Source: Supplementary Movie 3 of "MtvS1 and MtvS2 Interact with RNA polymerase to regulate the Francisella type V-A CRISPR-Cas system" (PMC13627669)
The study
The authors ask how the two native CRISPR-Cas systems of this bacterium (type II-B with Cas9, type V-A with Cas12) are regulated in different growth conditions, using fluorescently tagged nucleases and mutants of candidate regulators, including a gene they call mtvS1.

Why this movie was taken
It belongs to a set of four movies comparing the parental strain and an mtvS1 nonsense mutant (stop codons early in the gene; 'mtvS1 ns' in the label) in regions of different cell density. Here the mutant carries Cas12 fused to mCherry2 at its native chromosomal locus. Exponentially growing cells were loaded into a microfluidic plate at 37 °C and BHI medium was flowed through for 8 h. Each frame merges phase contrast (grey) with the RFP channel (Cas12-mCherry2), with the same contrast settings across the set. Three example fields, numbered in the label, appear to play one after another, each with its own clock (0 to 480 min, one image per 5 min). Field 13 x 13 µm; scale bar 1 µm.

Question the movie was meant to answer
What happens to the Cas12-mCherry2 signal in mutant cells over time, and does it depend on local cell density?

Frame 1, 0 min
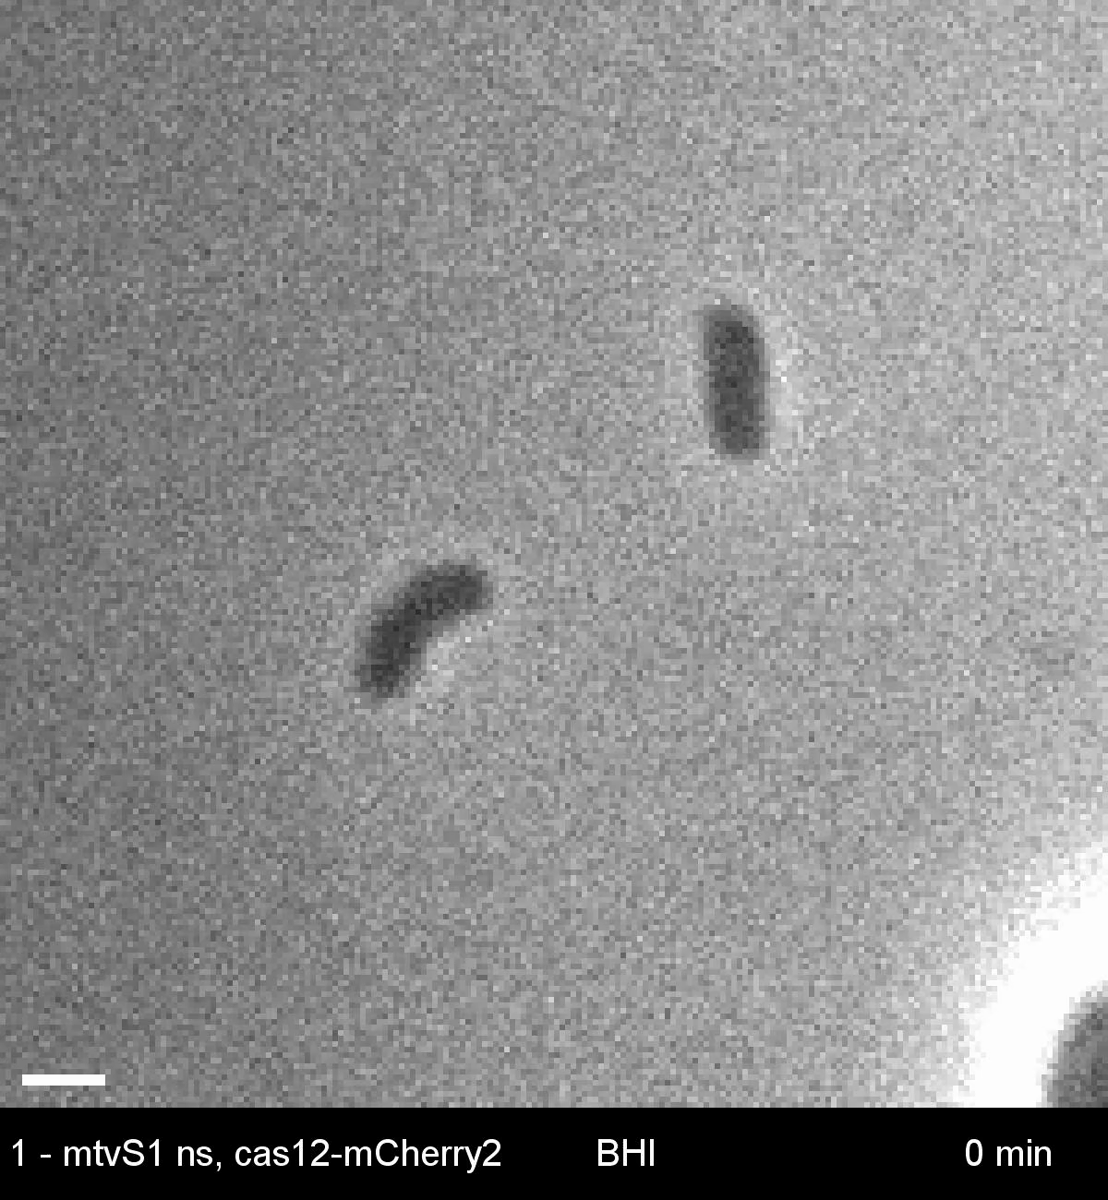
These are two isolated *Francisella novicida* cells, short rods about 2 µm long, carrying the type V-A nuclease Cas12 fused to mCherry2. In its normal role, Cas12 is loaded with a CRISPR RNA that it processes itself, and cuts invading DNA matching that guide. Making such a nuclease has costs, including the risk of self-targeting, so bacteria often tie its production to conditions. Because the fusion sits at the native locus, its signal reports the cell's own Cas12 level: synthesis, minus degradation and dilution by growth, with a lag for mCherry2 maturation. Early stop codons in mtvS1 should remove its protein product, so the movie asks whether Cas12 still changes as the cells multiply and crowd together. Flowing BHI should replenish nutrients and carry away secreted products, although a dense cluster could still create its own local environment.

At loading, Cas12 is low: neither cell shows mCherry2 signal above the phase image at this contrast, which does not rule out a basal amount. The cells come from exponential culture and lie apart, with almost no local crowding. One is straight; the other is longer and bent near its middle, perhaps approaching division, though no septum is resolved. The large bright-rimmed object beyond them is probably part of the chamber, not a bacterium.

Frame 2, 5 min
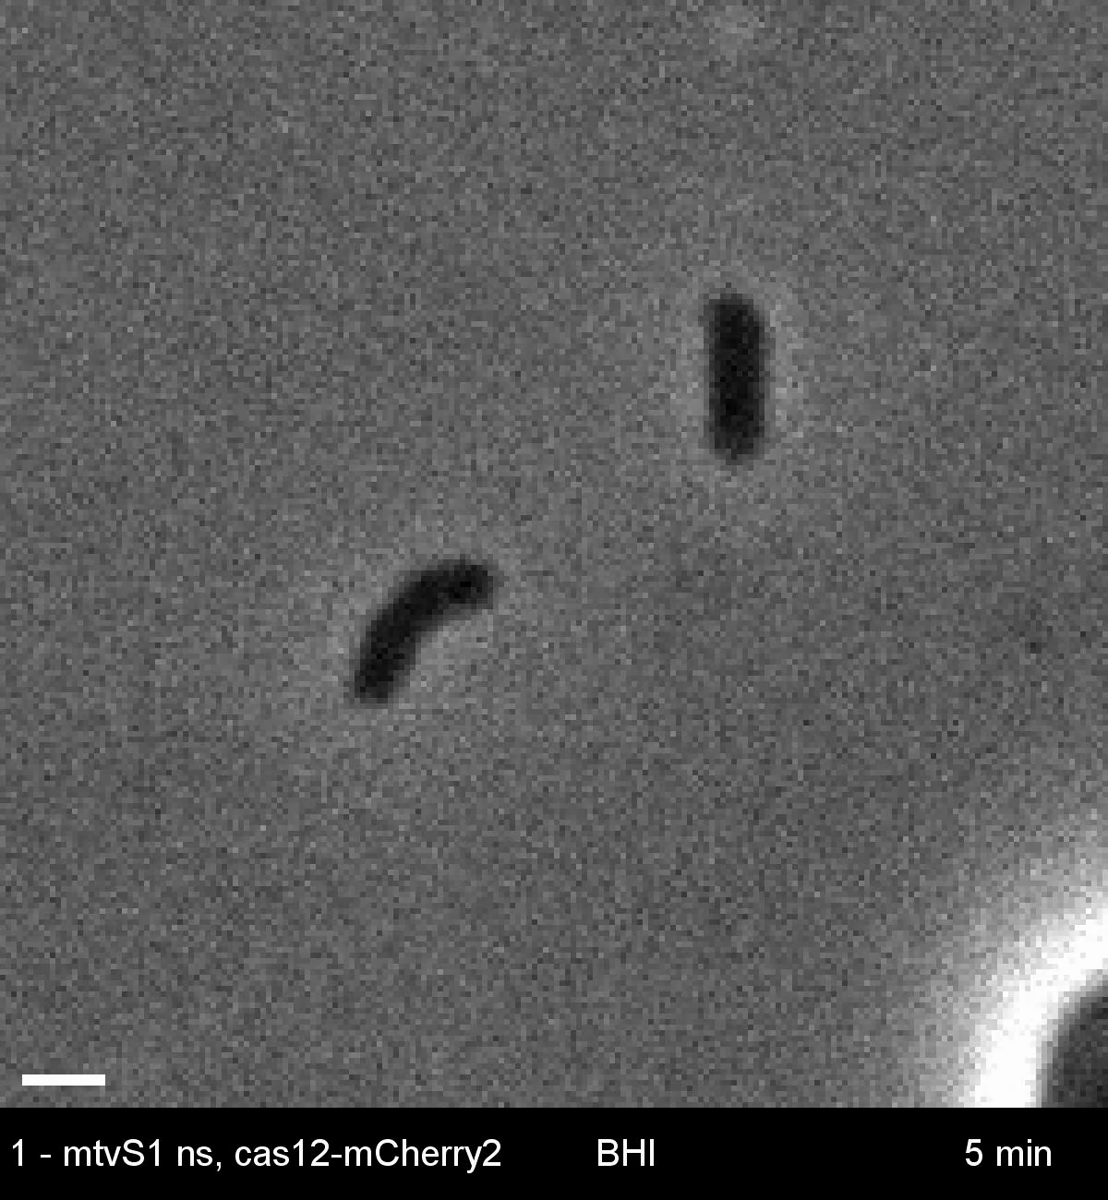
Both cells stay single and have no detectable Cas12-mCherry2 signal, which fits continued low Cas12, although five minutes is little time for newly made fusion protein to accumulate and for mCherry2 to mature. The cells look darker against the medium because focus and background brightness changed, so this says nothing about Cas12 or cell density.

Each rod may be slightly longer, the straight one going from about 1.8 to 2.0 µm with no clear increase in width. That is the direction expected if the cells are inserting new envelope and elongating in fresh BHI, but the sharper focus could account for much of the difference, so growth needs confirming in later frames. The bent cell keeps its bend as a smooth curve without a waist, so septation has not visibly begun. That does not exclude an early division site at the bend, because a septal ring could be in place before the envelope narrows enough to resolve. The two cells remain apart, so crowding has not yet been tested.

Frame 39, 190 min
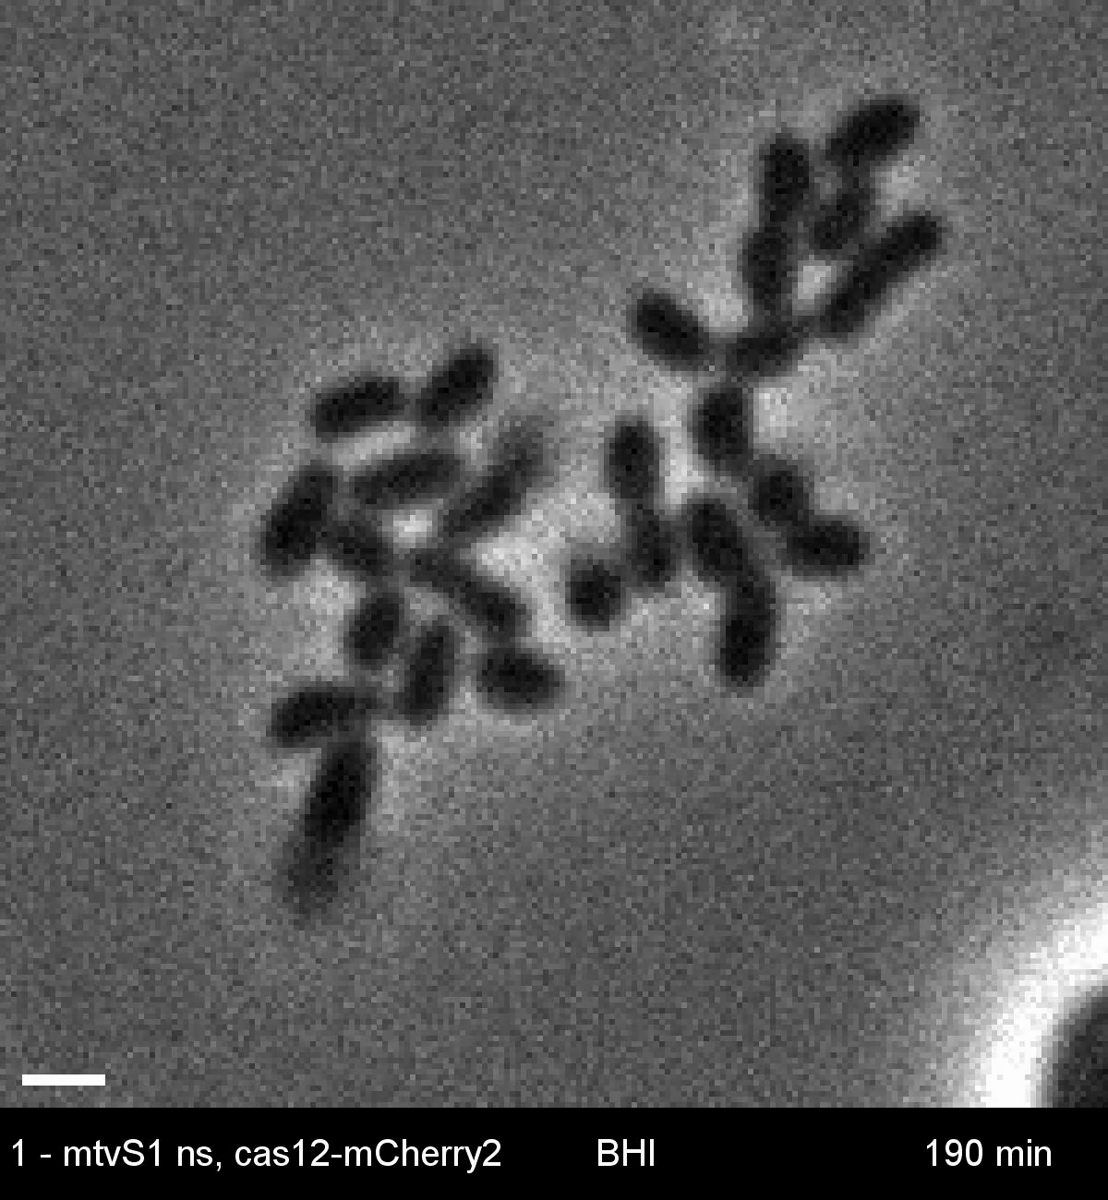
Both founders have multiplied in fresh BHI: from two cells to roughly 28, nearly four rounds of division at about 50 min each. This confirms the growth that was uncertain at 5 min. The curved founder divided first, pinching at its bend by 15–20 min and opening into a V by 30 min. The straight one narrowed at mid-length by 30 min and was deeply constricted by 35 min.

Daughters often stay in contact at their poles, probably through incompletely separated envelope or adhesion, and pivot into V shapes and short chains. As these elongate and fold, each lineage becomes a loose cluster, and the two now nearly meet. Blurred ends suggest that a few cells tilt out of the focal plane.

Cas12-mCherry2 remains undetectable in every cell. Such fast growth would dilute any stable protein, so synthesis is probably too low to outpace it. Early clustering has not visibly raised Cas12, but medium still separates many cells, so strong crowding remains untested.

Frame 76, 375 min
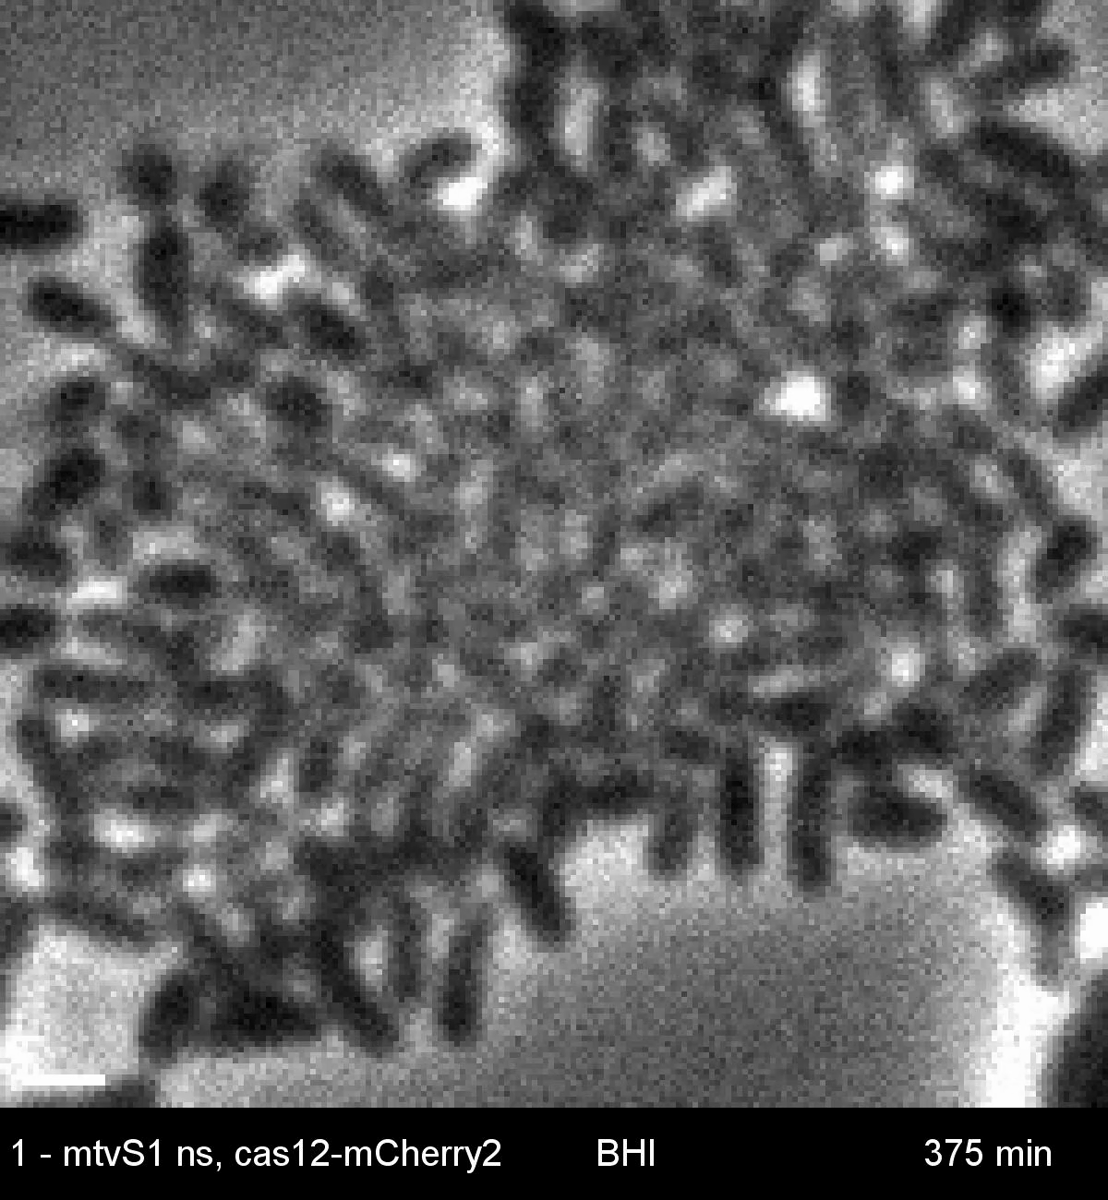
The two lineages have merged into one packed microcolony, so Cas12 now faces real crowding, and its mCherry2 signal still stays undetectable. Their fronts met by about 235 min. Continued growth then filled most of the medium-filled gaps between cells and pushed the colony past the field edges, covering about 90% of the field by 360 min. Many rods along the free margin point outward, as expected when growing neighbours push them toward open medium. In the centre, outlines blur into a low-contrast mosaic, probably because cells tilt and stack. The small bright patches there are medium between cells, not Cas12. A few separate cells also lie near the margin, some entering from outside, so the crowd may not be purely clonal.

The absence of signal is not yet a strong test. Parental colonies in the matching high-density movie are packed earlier, at about 285–330 min, yet their Cas12-mCherry2 is still faint at this clock time and doubles over its earlier level only around 390 min. Crowding by itself, in either strain, therefore does not raise Cas12 at once. The mutant must be watched for longer before its darkness says anything about mtvS1.

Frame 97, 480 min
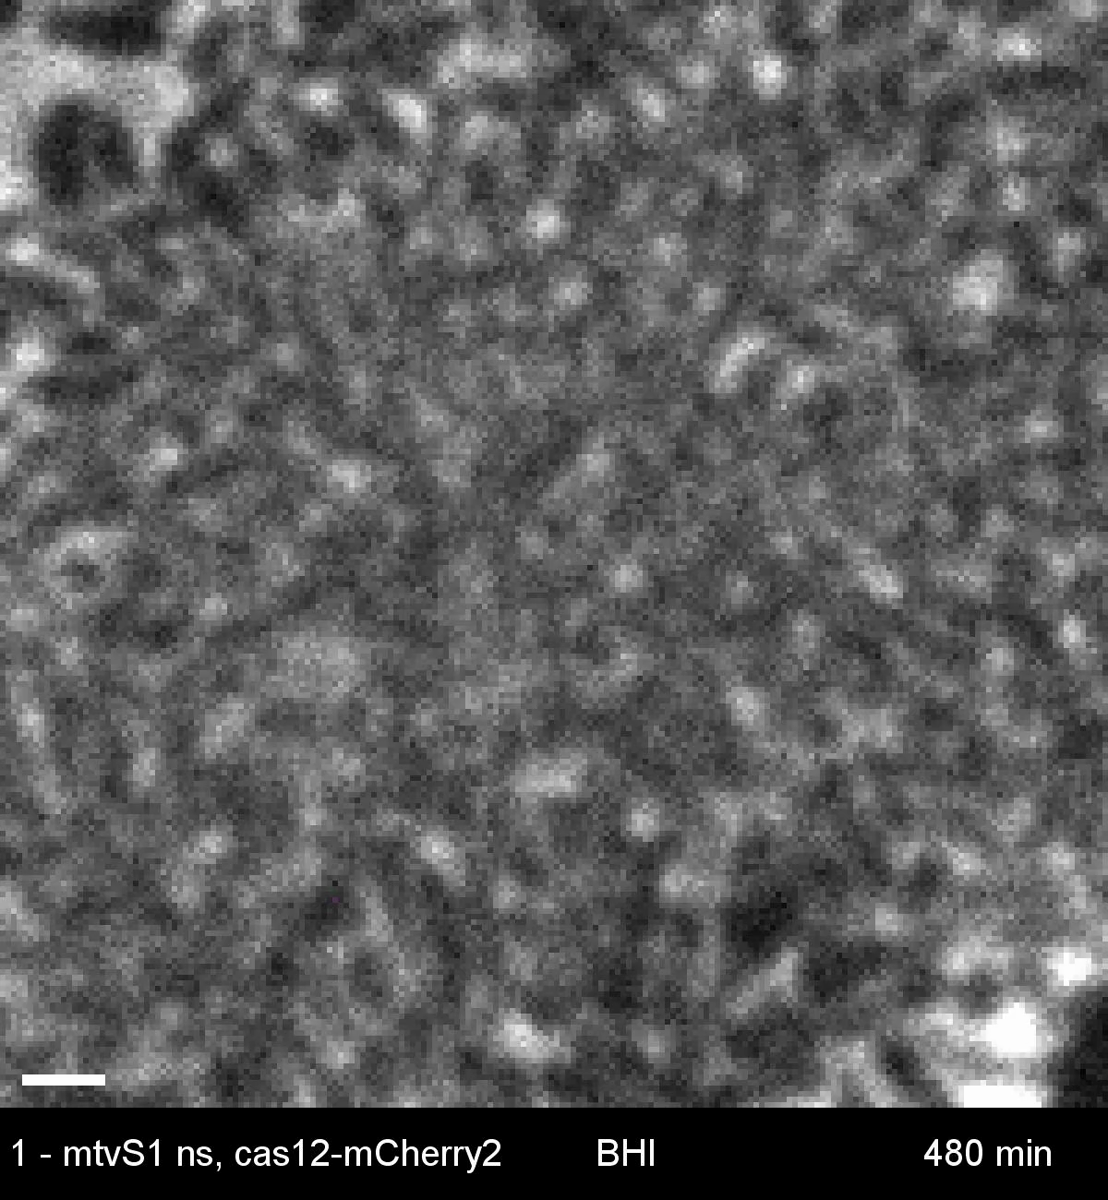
The colony has now closed over almost the whole field, the strongest crowding so far, yet the mutant's Cas12-mCherry2 remains undetectable. Continued growth is the likely driver: the cells advanced into the large medium-filled gap beside the chamber structure, filling most of it by about 445 min and leaving only a bright remnant. The opposite gap shrank too, and rods on that margin lay mostly along the edge at 430–445 min.

Sharp rods persist only near the remaining gaps. Elsewhere they give way to a blurred mosaic, probably of tilted and stacked cells, so division can no longer be timed here.

The darkness is now informative. In the matching parental movie, packed interiors brighten from about 390 min, some 60–105 min after filling 90% of the field, and are clearly lit by 480 min. This mutant colony has been equally full for about 120 min and shows nothing. Since parental interiors do light up, poor oxygen in a packed colony need not prevent mCherry2 from maturing. Low Cas12 synthesis is the simplest reading. One limit remains: empty medium shows faint RFP speckle in the parental movie and none here, so the mutant display hides more at its lower end, and a weak rise could be lost.

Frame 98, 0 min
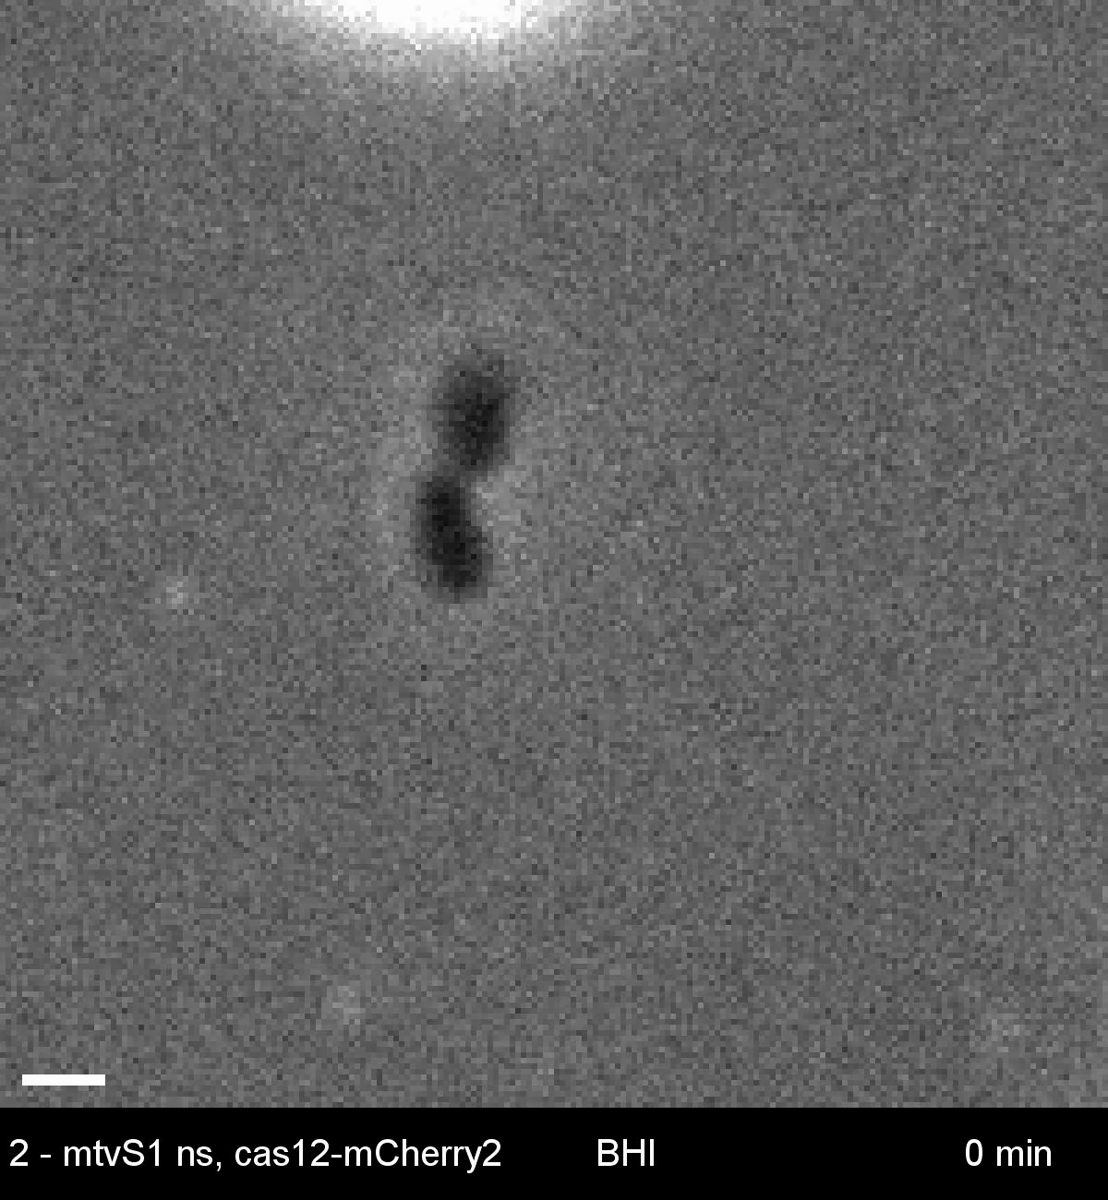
This is a new field at the start of its own run, so the crowded colony did not disperse. The system is back at low density: one pair of *F. novicida* mutant cells, each about 1.5 µm long, touching at one pole with open BHI around them. They are probably sisters at the end of division, because a deep, narrow junction separates two bodies of nearly equal length. The kink at the junction resembles the V-shaped pairs in the first field and suggests that they are already pivoting on a remaining polar link. Two cells that met by chance cannot be excluded from one frame.

Neither cell shows Cas12-mCherry2 above the phase image, which repeats the low starting level of the first field. These cells come from exponential growth, so the useful test is again whether Cas12 rises as they crowd. If the pair are sisters, they would found a single lineage here, rather than the two that merged before.

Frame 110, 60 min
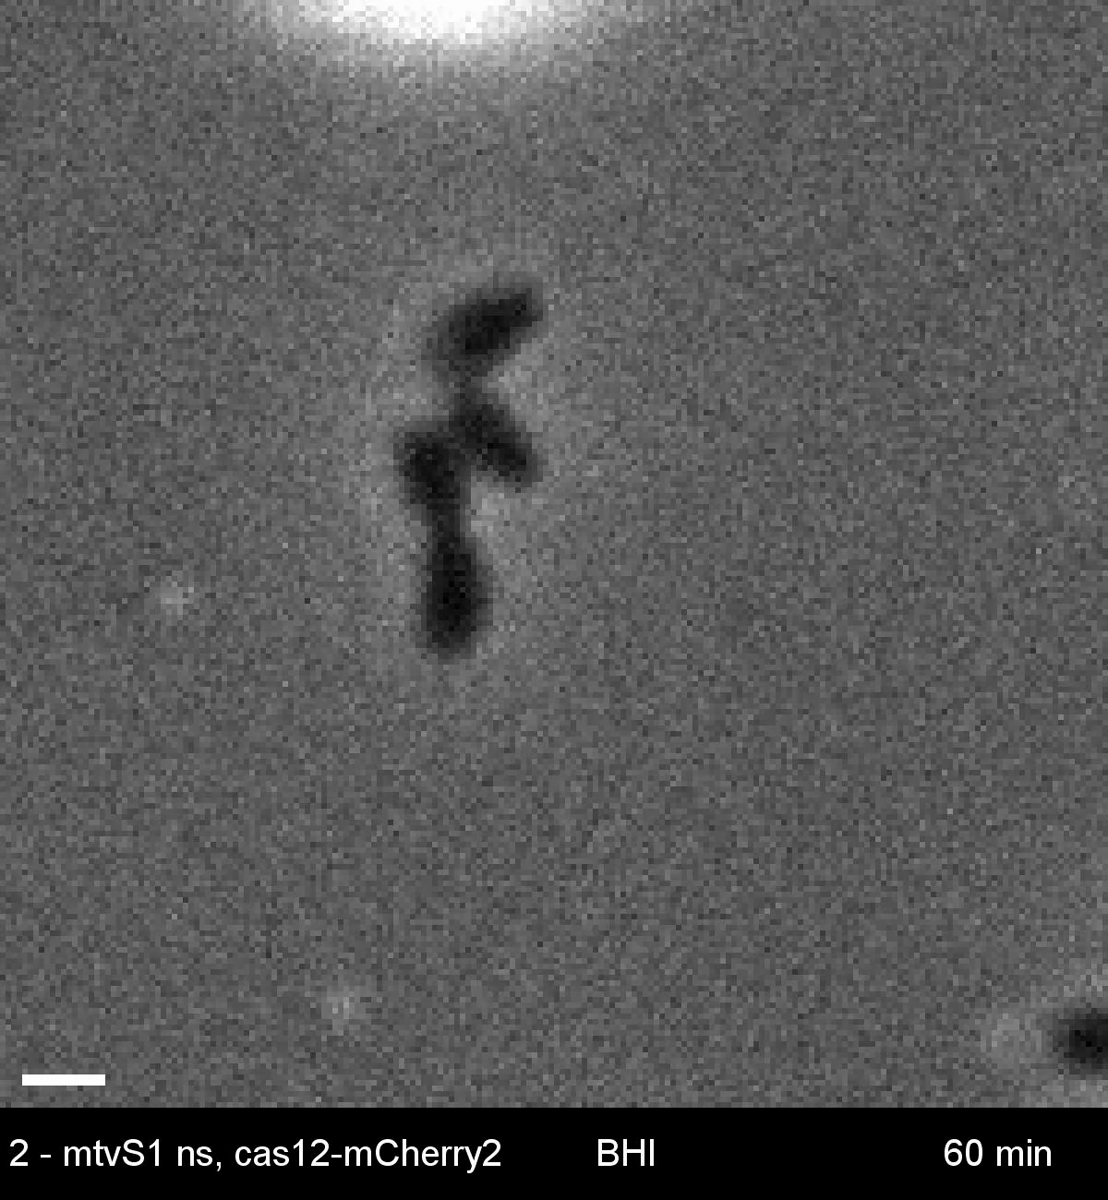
Both mutant cells have completed a growth phase and reached division almost together, each elongating from about 1.5 µm at the start to nearly 2.8 µm. The near-synchrony fits sisters born around time zero, and a cycle of about an hour is broadly consistent with the first field. The cell nearer the chamber structure bends at mid-length by 40 min, pinches by 50 min, and now forms a V of two bodies joined by a faint bridge. Its partner is slightly behind, with a narrow waist. In Gram-negative bacteria, an FtsZ ring guides such inward envelope growth, and the last polar link probably acts as the hinge.

The original pair did not pivot into a V, as I suggested; it straightened, then its inner poles slipped side by side as both cells lengthened. A dark body at the field edge may be a cell arriving from outside.

Cas12-mCherry2 stays undetectable through this cycle, repeating the low-density result.

